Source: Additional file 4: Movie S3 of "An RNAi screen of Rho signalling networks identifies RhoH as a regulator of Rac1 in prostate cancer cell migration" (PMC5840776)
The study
The authors use siRNAs to deplete Rho GTPases, their regulators and their effectors in PC3 cells, a human prostate cancer line that mostly migrates as single cells, and test what this does to migration. One of the proteins studied is RhoH, an atypical Rho GTPase that does not hydrolyse GTP.

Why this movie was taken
It is one of three movies of random migration of sparse cells. These cells were transfected with siRhoH-2, one of two single siRNAs against RhoH; the companion movies show control siRNA and siRhoH-1. It is a single panel of greyscale transmitted-light images that look like phase contrast, with no fluorescent marker. Cells were in plastic dishes at 37 °C, 10× objective; the 8 min interval matches the experiment in 1% serum without added HGF. One frame every 8 min, 136 frames, so about 18 h; no clock is printed. Imaging began roughly two days after transfection (exact time unsure). Scale bar 20 µm.

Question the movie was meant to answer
How do individual PC3 cells treated with this RhoH siRNA move over many hours, in speed and direction?

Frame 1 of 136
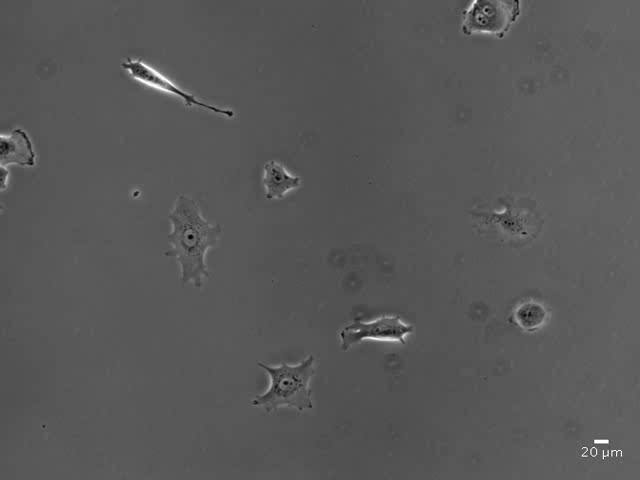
These are single PC3 prostate cancer cells, each moving by its own cycle of adhesion and force. In migrating cells generally, Rac-driven actin polymerisation pushes out a lamellipodium, new integrin adhesions grip the dish, and RhoA-driven actomyosin contraction pulls the body forward and frees the rear. Speed depends on how fast this cycle turns, and direction on whether one front keeps dominating. RhoH does not hydrolyse GTP, so its influence probably depends largely on how much protein is present, which is what the siRNA should lower; knockdown itself cannot be seen here.

At the start the cells are attached and mostly out of contact, so neighbours should steer them little, and their shapes vary widely. One has a thick, refractile body drawn into a thin process, about 170 µm in all, which could be an unreleased tail or a second protrusion. Others are flat, with concave edges between several anchored corners, suggesting cortical tension between adhesions and no single front. The cell at the left edge has a broad, dark, curved margin, probably a ruffling lamellipodium, while a compact round cell is weakly spread or perhaps nearing division. One still frame cannot reveal speed or direction, nor attribute these shapes to RhoH loss without the control.

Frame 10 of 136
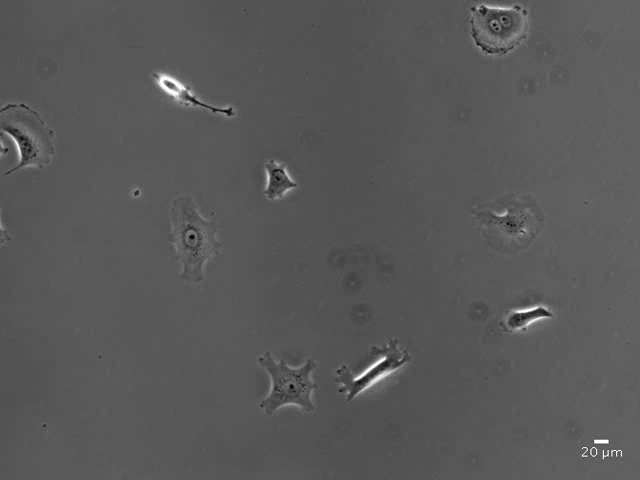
Over these 72 minutes the cells differ mainly in whether one protrusive front dominates. The lower central cell extends a broad, thin lamellipodium and withdraws its pointed rear within about 8 minutes, probably as actomyosin tension breaks the rear adhesions. Its body travels roughly 65 µm, mostly in the first 50 minutes. It then stretches between two ruffling ends and slows, as expected when opposed fronts share the traction. It turned close to its star-shaped neighbour; contact inhibition is possible, but contact is not clear.

The cell at the left edge keeps one front and has become a crescent with a ruffling convex margin and concave rear. The elongated cell's process tip holds while the opposite end retracts toward it and the body rounds up, so the process is acting as an anchor rather than a trailing tail. The compact round cell elongated without dividing, so it was not in mitosis. The large flat cells barely moved, all under the same siRNA.

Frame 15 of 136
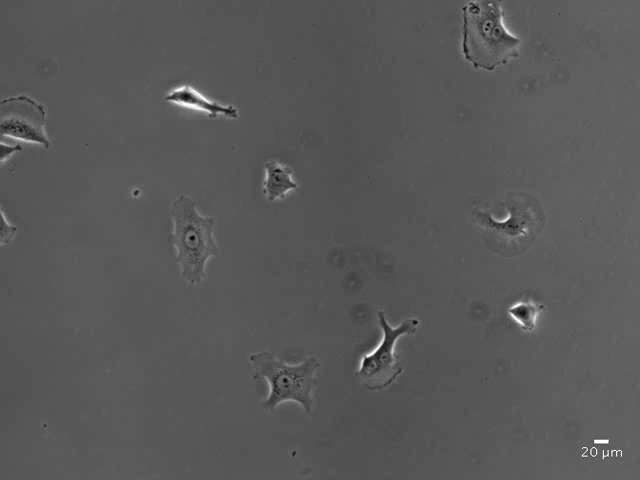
The lower central cell resolves its stalemate by building a third front on its flank. Its left arm extends almost to the star-shaped cell and stays there for about 16 minutes. A thin lamella then appears along its lower side, and within the next 8 minutes that arm collapses into the body, leaving two branched arms trailing behind a broad ruffling edge. Probably Rac-driven protrusion shifted to the flank while contractility released the arm. Contact inhibition remains plausible, but the flank front preceded withdrawal, so competition between protrusions could also explain it.

The elongated cell rounds, then flattens again closer to its process, whose tip barely moves, supporting the anchor reading. The crescent cell protrudes increasingly upward while its right margin is drawn into a concave edge; its lower tail holds until released in the last 8 minutes. The upper-right cell, apparently binucleate, advances its ruffled lower margin about 20 µm while its right side becomes concave. The large flat cells stay put.

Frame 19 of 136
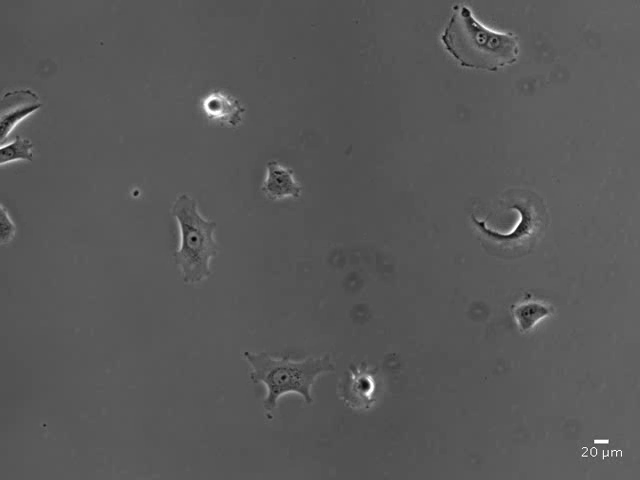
Two cells round up abruptly as stored tension is released. The elongated cell's process widens into a ruffling, fingered lamella while its opposite tip holds for about 24 minutes, then that tip recoils into a refractile body within 8 minutes. The process I called an anchor has thus become the front, leaving a true tail behind. Elastic recoil with actomyosin contraction probably drives the rounding; the persisting lamella argues against mitosis, without excluding it.

The lower central cell withdraws its trailing arms, but its flank front does not last: it becomes a spindle, protrudes toward the star-shaped cell, then rounds. The star cell also extends an arm toward it, so contact inhibition looks less likely for the earlier turn.

The crescent cell's rear catches up with a nearly stationary front. The tip below it shows its own nucleus, so it belongs to a separate small cell, which spreads a fingered front along the side the crescent cell has just vacated. The binucleate cell swings its front sideways by about 25 µm. The left-hand flat cell replaces several scallops with one concave edge, suggesting lost anchors, but stays put.

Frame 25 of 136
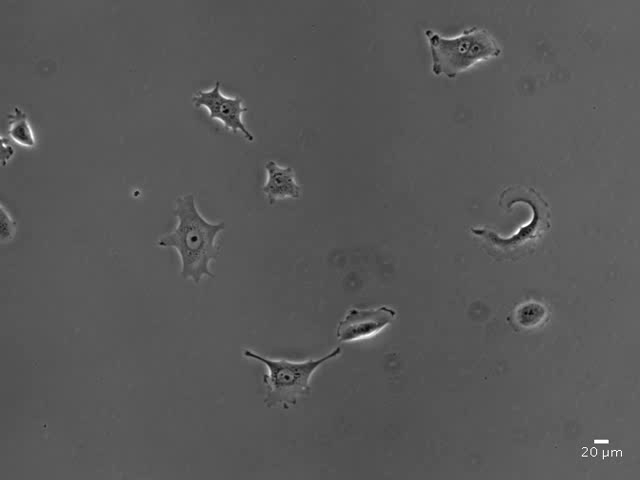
The lower central cell re-spreads after its collapse and escapes from its neighbour. Within 8 minutes it meets the star cell's outstretched arm, then lengthens, pushes a thin lamella away from the touching side and pulls its body after it, about 80 µm in 48 minutes. The star cell then gives up its lower anchor, ruffles along the margin facing away and leaves a thin arm behind. Both repolarising away from the contact makes contact inhibition more likely for this turn; in other experiments PC3 cells repel each other through EphA receptors, Vav2 and RhoA (PMC4058079). Chance switching remains possible.

The rounded elongated cell flattens into one multi-armed cell, so it was not dividing. The binucleate cell thins, withdraws a tail and shifts about 25 µm, its formerly concave upper edge now ruffling. At the left edge, the small cell turns from sideways to upward, and the crescent cell mostly leaves view. The left-hand flat cell pushes a new arm through its concave edge while its nucleus stays put: protrusion without net traction.

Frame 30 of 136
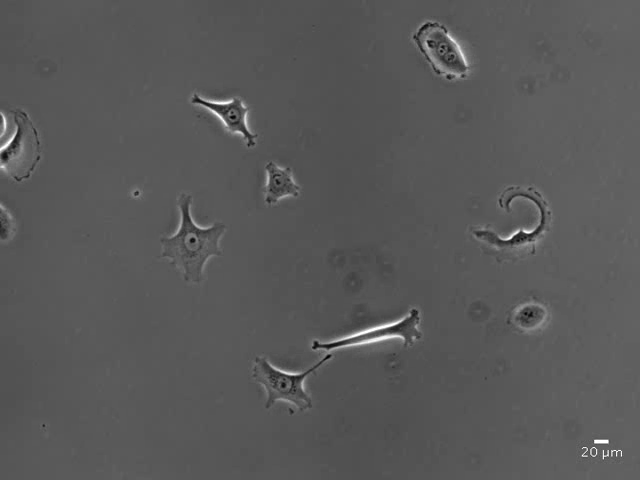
The lower central cell turns its traction against itself: both ends advance about 35 µm, mostly within 24 minutes, doubling its length to about 155 µm and pulling its body into a refractile cable. One end fans out while the other narrows to a small foot, so a front-rear axis may be forming, but the tail has not let go. Because that foot reached back past the star cell's arm tip, "escapes" was premature, and this cell's part in contact inhibition looks weaker.

The star cell's far arm collapses into its body within 8 minutes and a ruffling lamella occupies that side, yet its nucleus moves only about 10 µm; its remaining arm shortens slowly, probably still acting as a brake.

The binucleate cell shows the complete cycle: its ruffling side holds, the opposite side detaches, and its nuclei shift about 30 µm. The multi-armed cell loses corners and becomes spindle-like without travelling. At the left edge, a cell spreads a broad lamella back into view, perhaps the returning crescent cell. The left-hand flat cell stays put.

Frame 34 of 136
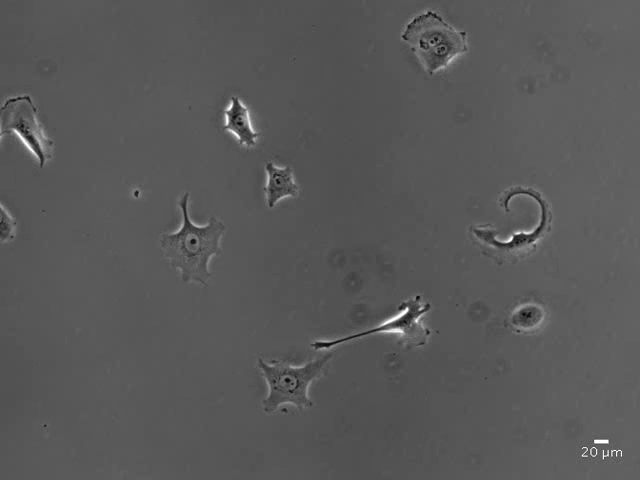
The lower central cell's two-way pull resolves into a front and a rear. Its fanned end broadens into a ruffling lamella, most clearly in the last 16 minutes, while cell material moves into it and the other side thins to a narrow cord. The small foot barely moves, so polarity is established before the rear detaches: that adhesion still outlasts the contractile pull.

The former multi-armed cell shows the opposite outcome. Its long process thins, then snaps back about 45 µm within 8 minutes; the body becomes compact and refractile but its nucleus shifts only about 10 µm, suggesting stored tension mostly changed shape rather than producing travel.

The binucleate cell opens a broad ruffling fan on its leading side and its nuclei follow by about 15 µm. At the left edge, the crescent-like cell turns its front from sideways to upward, its old flank narrowing into a tail. The star cell's arm is not merely a brake, as I suggested: it broadens into a lamella. The sickle-shaped and large flat cells remain in place.

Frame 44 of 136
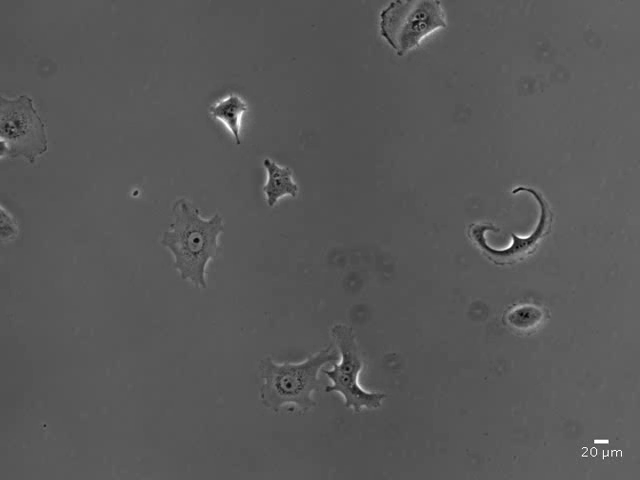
The lower central cell finally frees its rear, but not behind the front it had built. The fan end gives way to a smooth lamella along its lower flank within 16 minutes, and only then does the long tail release, within the next 8. The front I described as established was therefore temporary. The freed cell travels about 100 µm overall, back to the star cell's arm, so simple contact inhibition fits poorly. Its ruffling margin facing the star cell does become scalloped, while lamellae spread at its two ends, so local suppression at the contact remains possible. The star cell keeps its arm and stays put.

The binucleate cell remains the more persistent migrant: its nuclei follow the ruffling front about 45 µm, with a taut concave rear. The compact former multi-armed cell gains a wider front and pointed tail, now shifting about 25 µm. The left-hand flat cell absorbs its upper arm into a broad margin without moving its nucleus, and the sickle cell shortens its curled tip without travelling.

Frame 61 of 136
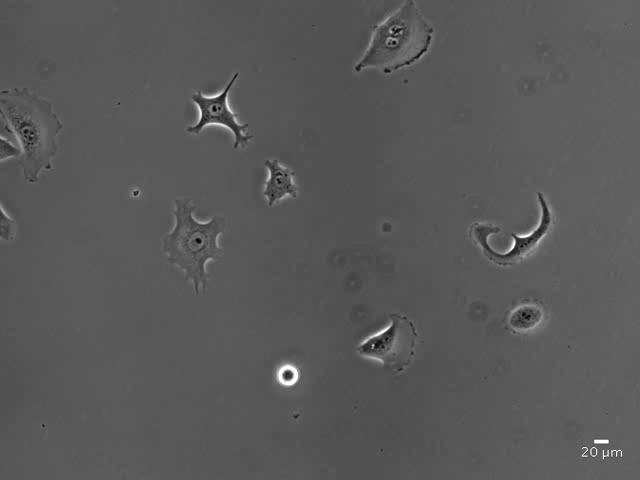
The star cell gives up its adhesions and becomes a sphere, probably rounding for mitosis. It loses its outstretched arm, shrinks into a spiky body and sends out arms again, then all of them let go within one 8-minute step and the body is smoothly round 16 minutes later. In dividing cells generally, adhesions shrink while RhoA-driven cortical actomyosin and osmotic pressure round the body. Unlike the earlier recoils, no lamella remains, but detachment or death is possible until it divides or re-spreads.

The lower central cell separates from it within 24 minutes, then passes its front from the lower end to the upper end to the opposite flank. Its body covers roughly 150 µm for about 65 µm net. It approaches the star cell again, but its front swings upward while still about 20 µm short; only then does a thin spike from the star cell come up to its trailing corner. That order favours spontaneous front switching over contact inhibition for this turn.

The binucleate cell, which I called persistent, advances about 40 µm and then reverses polarity: its taut rear becomes a ruffling front within about 24 minutes, leaving a tail at its old leading side. The compact cell re-spreads into several arms with little travel; the flat and sickle cells stay put.

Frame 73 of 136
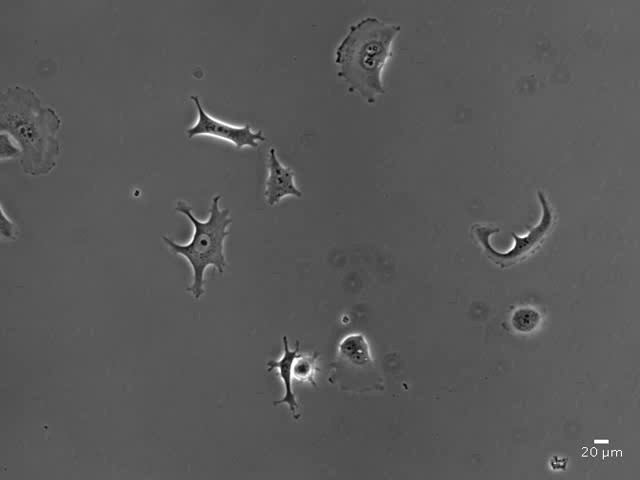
The star cell was in mitosis, which rules out the death or detachment I left open. It stays spherical for at least 32 minutes, becomes two-lobed about 48 minutes in, and yields two cells. One puts out spiky processes within the next 16 minutes and flattens into a spindle; its sister stays round beside or over it and extends fine spikes only about 32 minutes later. The overlap suggests a tilted division axis, so one daughter probably met the dish first and rebuilt adhesions sooner.

The lower central cell's front is not switching at random here: it sweeps around the cell, from right to top to left to bottom, in about 96 minutes. The body turns largely on the spot, about 35 µm net, probably because protrusion spreads laterally along the margin. Speed without net travel results.

The binucleate cell also turns its front, releases its tail within 16 minutes and becomes a crescent, its nuclei following about 40 µm. The left-hand flat cell draws its edges into deep concave arcs between arms: more tension, little travel.

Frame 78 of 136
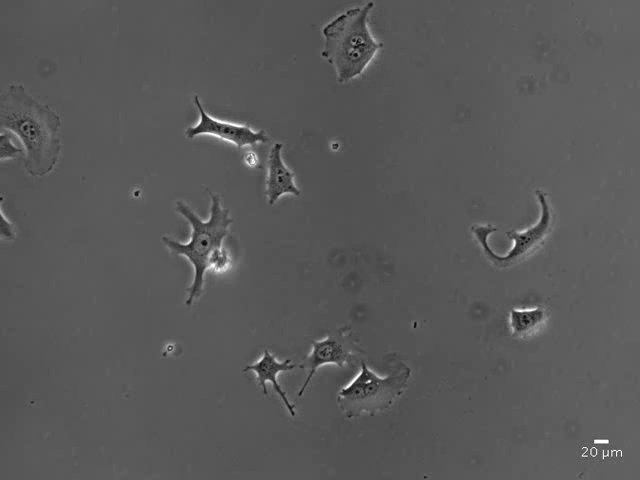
The two daughters finish re-spreading and polarise apart. The delayed sister catches up within 8 minutes, flattening from a sphere into a spiky cell, so its adhesion machinery was late rather than defective. It then fans out fingered protrusions on the side away from its twin and keeps a thin tail behind, while the first daughter draws in and then sprouts new arms, one reaching back toward its sister. Their bodies separate from about 25 to 85 µm, the sister covering most of it. Renewed Rac-driven protrusion after mitosis probably drives this; contact repulsion may help.

The lower central cell, which looks binucleate, turns front rotation into travel: its body follows the lower lamella about 55 µm. One lateral arm reaches the sister, then withdraws in the last 8 minutes as the lamella swings to the opposite side, continuing the earlier sweep. Contact may have merely reinforced that turn.

The upper binucleate cell releases its lower tail and shifts about 25 µm. The large flat and sickle cells stay put.

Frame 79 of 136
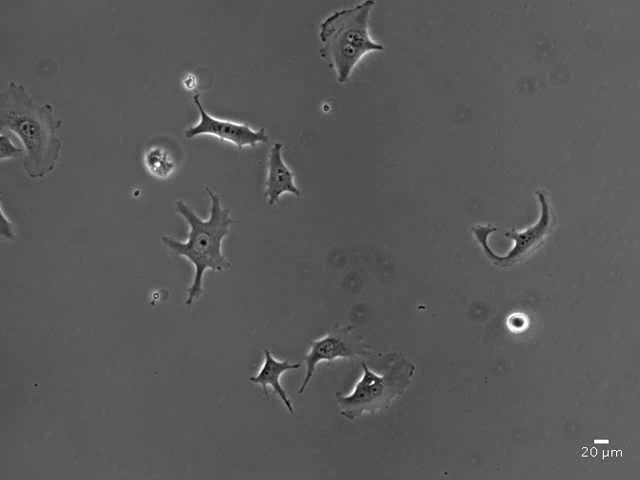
The small cell below the sickle cell gives up its spread shape and becomes a smooth, strongly refractile sphere within these 8 minutes, with no arm or lamella left. It had been a compact wedge with one straight, taut edge, so it had little adhesion to dismantle. Mitotic rounding, with cortical actomyosin and osmotic pressure acting as adhesions shrink, is probable because the shape resembles the star cell's before it divided. Recoil or detachment remains possible until it divides or re-spreads.

The granular body lying against the left-hand flat cell is now about 165 µm away, and a smaller one has shifted about 140 µm the same way. These are probably dead cells or fragments carried by flow in the medium, far too fast for crawling. The flat cell was not pulled along; its margin is intact where the body lay, with one small dark particle left on it.

The later-spreading daughter's fan now reaches the edge of the lower central cell's lamella, with no withdrawal yet, while her twin shortens her outer arm. The other cells barely change.

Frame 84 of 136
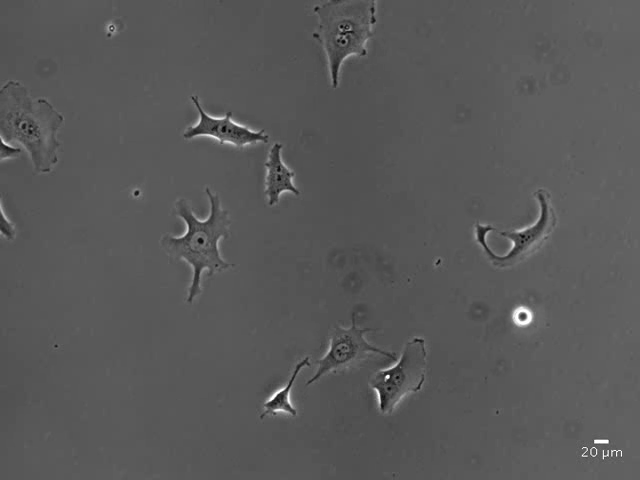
Contact between the delayed daughter and the lower central cell is followed by loss of protrusion on the daughter's side. Her fan stays broad for about 16 minutes after touching, then breaks up over the next 24 into narrow arms, one still reaching her neighbour. The lower central cell gives up its trailing left arm, mostly in the last 16 minutes, and its body shifts about 30 µm away. Local Rac loss at the contact would fit contact inhibition, but this cell's front already faced away, so its departure is weaker evidence.

The first daughter extends an arm to her sister's tail, yet her body contracts about 45 µm the other way, becoming compact: that arm acts as a tether, not a front.

The binucleate cell releases its right-hand tail within 8 minutes and turns upward, drawing its lower end into a new tail as its nuclei follow about 15–20 µm.

The small spherical cell stays round for 40 minutes without dividing. It holds its place while loose bodies drift, so full detachment is unlikely; mitosis remains unproven.

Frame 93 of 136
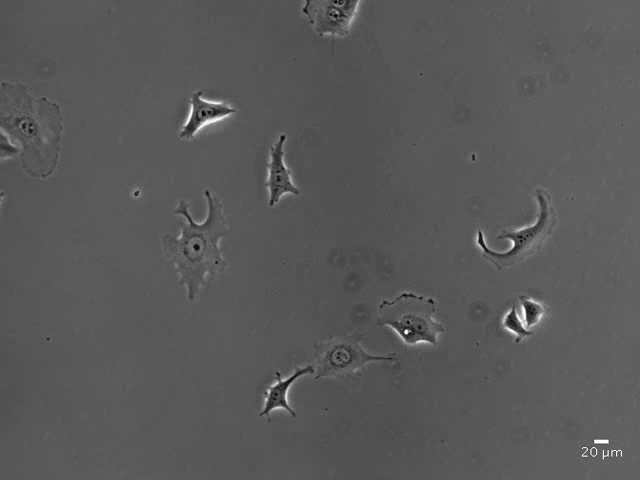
The small spherical cell was in mitosis, which settles the question left open. It stays round for at least 48 minutes, is two-lobed by about 64, and both daughters are flat wedges about 48 minutes later. Again they re-spread out of step: one grips the dish within about 16 minutes of the two-lobed stage, while its sister stays round for roughly another 16–30, probably because the first occupies the nearest substrate.

The lower central cell completes a full migration cycle. Its front swings from its outer flank to its upper end, spreads into a fingered lamella, and its rear then collapses within 8 minutes; the nuclei travel about 80 µm. The earlier-contacted daughter loses her tail but keeps her arm toward the departing cell, so contact does not force withdrawal there.

The upper spindle-shaped cell thins its right process to a thread, which snaps back about 45 µm. The binucleate cell shortens its tail gradually, then quickly, leaving a fine thread, probably a retraction fibre, as its nuclei are carried about 35 µm to the upper edge of the field. The large flat cells stay put.

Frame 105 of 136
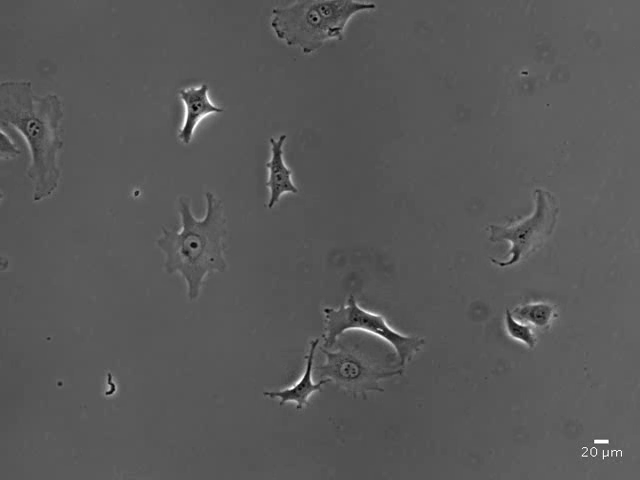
The lower central cell swings its front toward the flat daughter, meets her after about 32–48 minutes, then splits it around her. Its trailing right end retracts within about 16 minutes. Two lamellae then spread on either side of her while the margin between them pulls back into a taut arc, opening a gap. Local loss of Rac-driven protrusion with raised RhoA contractility at the contact would explain this; tension between the two new anchors could also draw the arc. The cell ends about 145 µm long, its nuclei shifted roughly 70 µm.

The daughter loses her right arm around first contact, then regrows fingers there and stays spread, so any inhibition is partial. Her twin draws in its lower tail, shifts about 35 µm and extends a long arm toward the larger cell.

The upper binucleate cell stays at the edge of the field and builds a ruffling lower-left front that brings it back into view, stretching a tail behind on its right. The sickle cell shortens its curled arm and the left-edge cell lengthens downward, both with little nuclear travel.

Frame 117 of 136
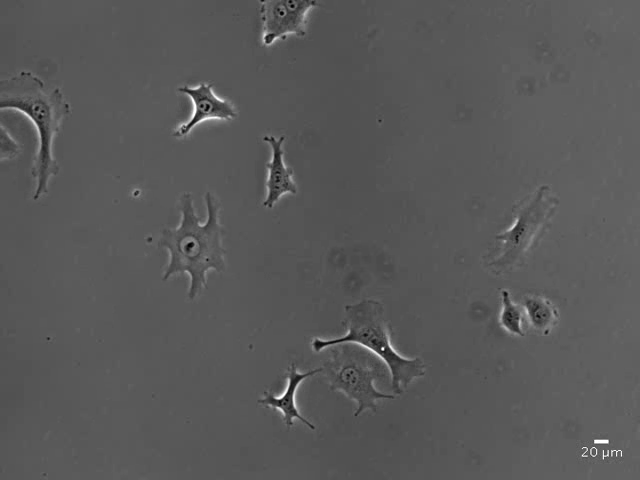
The lower central cell repeats its encounter with the flat daughter, and ends the same way. Its right end first narrows to a tail while a fan spreads on the side away from her. Over the next 16 minutes that fan collapses and a thin lamella forms facing her, carrying the body back about 30 µm. Once it meets her, that margin becomes a taut arc within about 16 minutes while new lamellae open elsewhere. The repetition strengthens the case for local Rac loss and raised contractility at contact, though she stays spread and tension between anchors remains possible. Her twin's long arm touches the larger cell's edge, then shortens about 40 µm.

One small daughter near the sickle cell rounds up and re-spreads within about 32 minutes without dividing, so rounding alone does not mark mitosis here; contractile recoil is probable. The sickle cell replaces its curled arm with a flat lamella, its nucleus nearly stationary. The binucleate cell releases its right tail and shifts about 45 µm, and the left-edge cell's body follows an upper ruffling front about 25 µm.

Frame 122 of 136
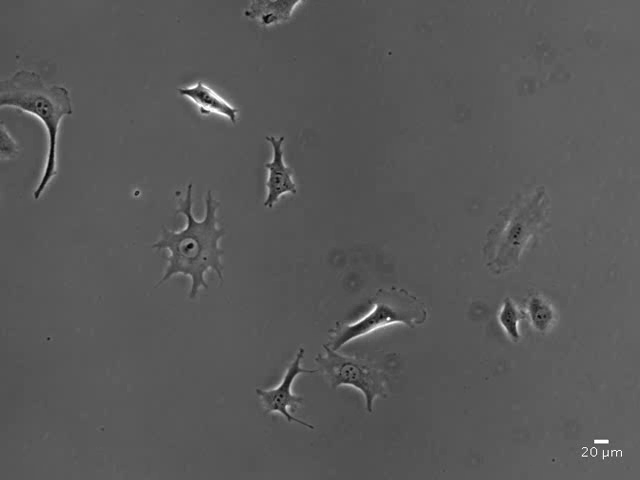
The lower central cell breaks its embrace of the flat daughter by dropping its anchors one at a time. Its left arm collapses within 8 minutes, the right end, already thinned to a tail, goes in the next 8, and the upper lamella becomes a ruffling front. The nuclei end only about 30 µm away, and the cell stretches its rear back to her edge, where a new taut arc spans front and rear beside the gap. An arc between anchors without contact along it suggests tension explains more of the earlier arcs than I allowed; local Rac loss at contact is not excluded.

The upper multi-armed cell's lower arm carries a curled fragment that drifted onto its tip from the medium. The arm thins to a straight thread over about 24 minutes, then recoils within 8, leaving a refractile spindle whose nucleus barely moves. Its adhesion gave way; whether drag on the fragment helped is a guess. Failed adhesion again reshapes rather than transports.

The left-edge cell narrows its rear into a tail still gripping the dish. The sickle cell flattens in place, the binucleate cell's nuclei pass out of view as its margin retreats about 20 µm, and the large flat cell only sharpens its arms.

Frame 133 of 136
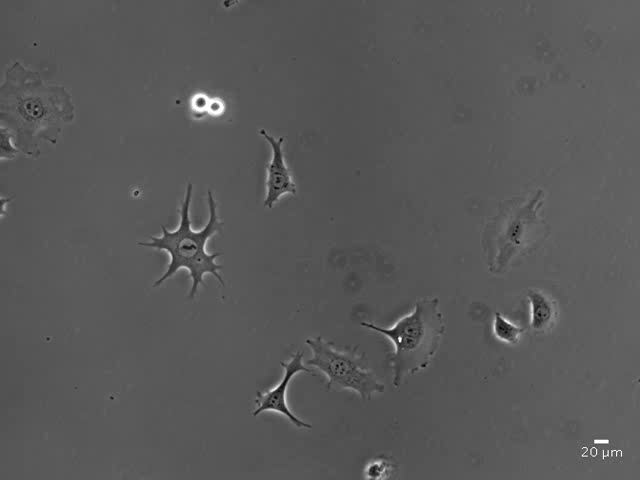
The upper spindle-shaped cell was entering mitosis. It pulls in its ends within about 16 minutes, becomes a smooth sphere by about 24, stays round for roughly 50, and is two-lobed at the end. The recoil of its lower arm just before was therefore probably the start of mitotic rounding.

The lower central cell finishes leaving the flat daughter: its tail withdraws and its right end then collapses within 8 minutes. A lamella opens on its lower right, so the front has turned again, and the nuclei end about 50 µm away. The twin keeps its arm on her and forms a deep arc beside open substrate, supporting tension between anchors.

The left-edge cell draws in its 130 µm tail over about 40 minutes, then spreads almost evenly, losing its polarity with little nuclear travel. The binucleate cell leaves the field. The left-hand flat cell thins to sharp arms while its dark nuclear body lengthens into a bar, still inside a clear nuclear outline. This may be a reshaped or turning nucleolus; a metaphase plate without rounding is possible but unproven.

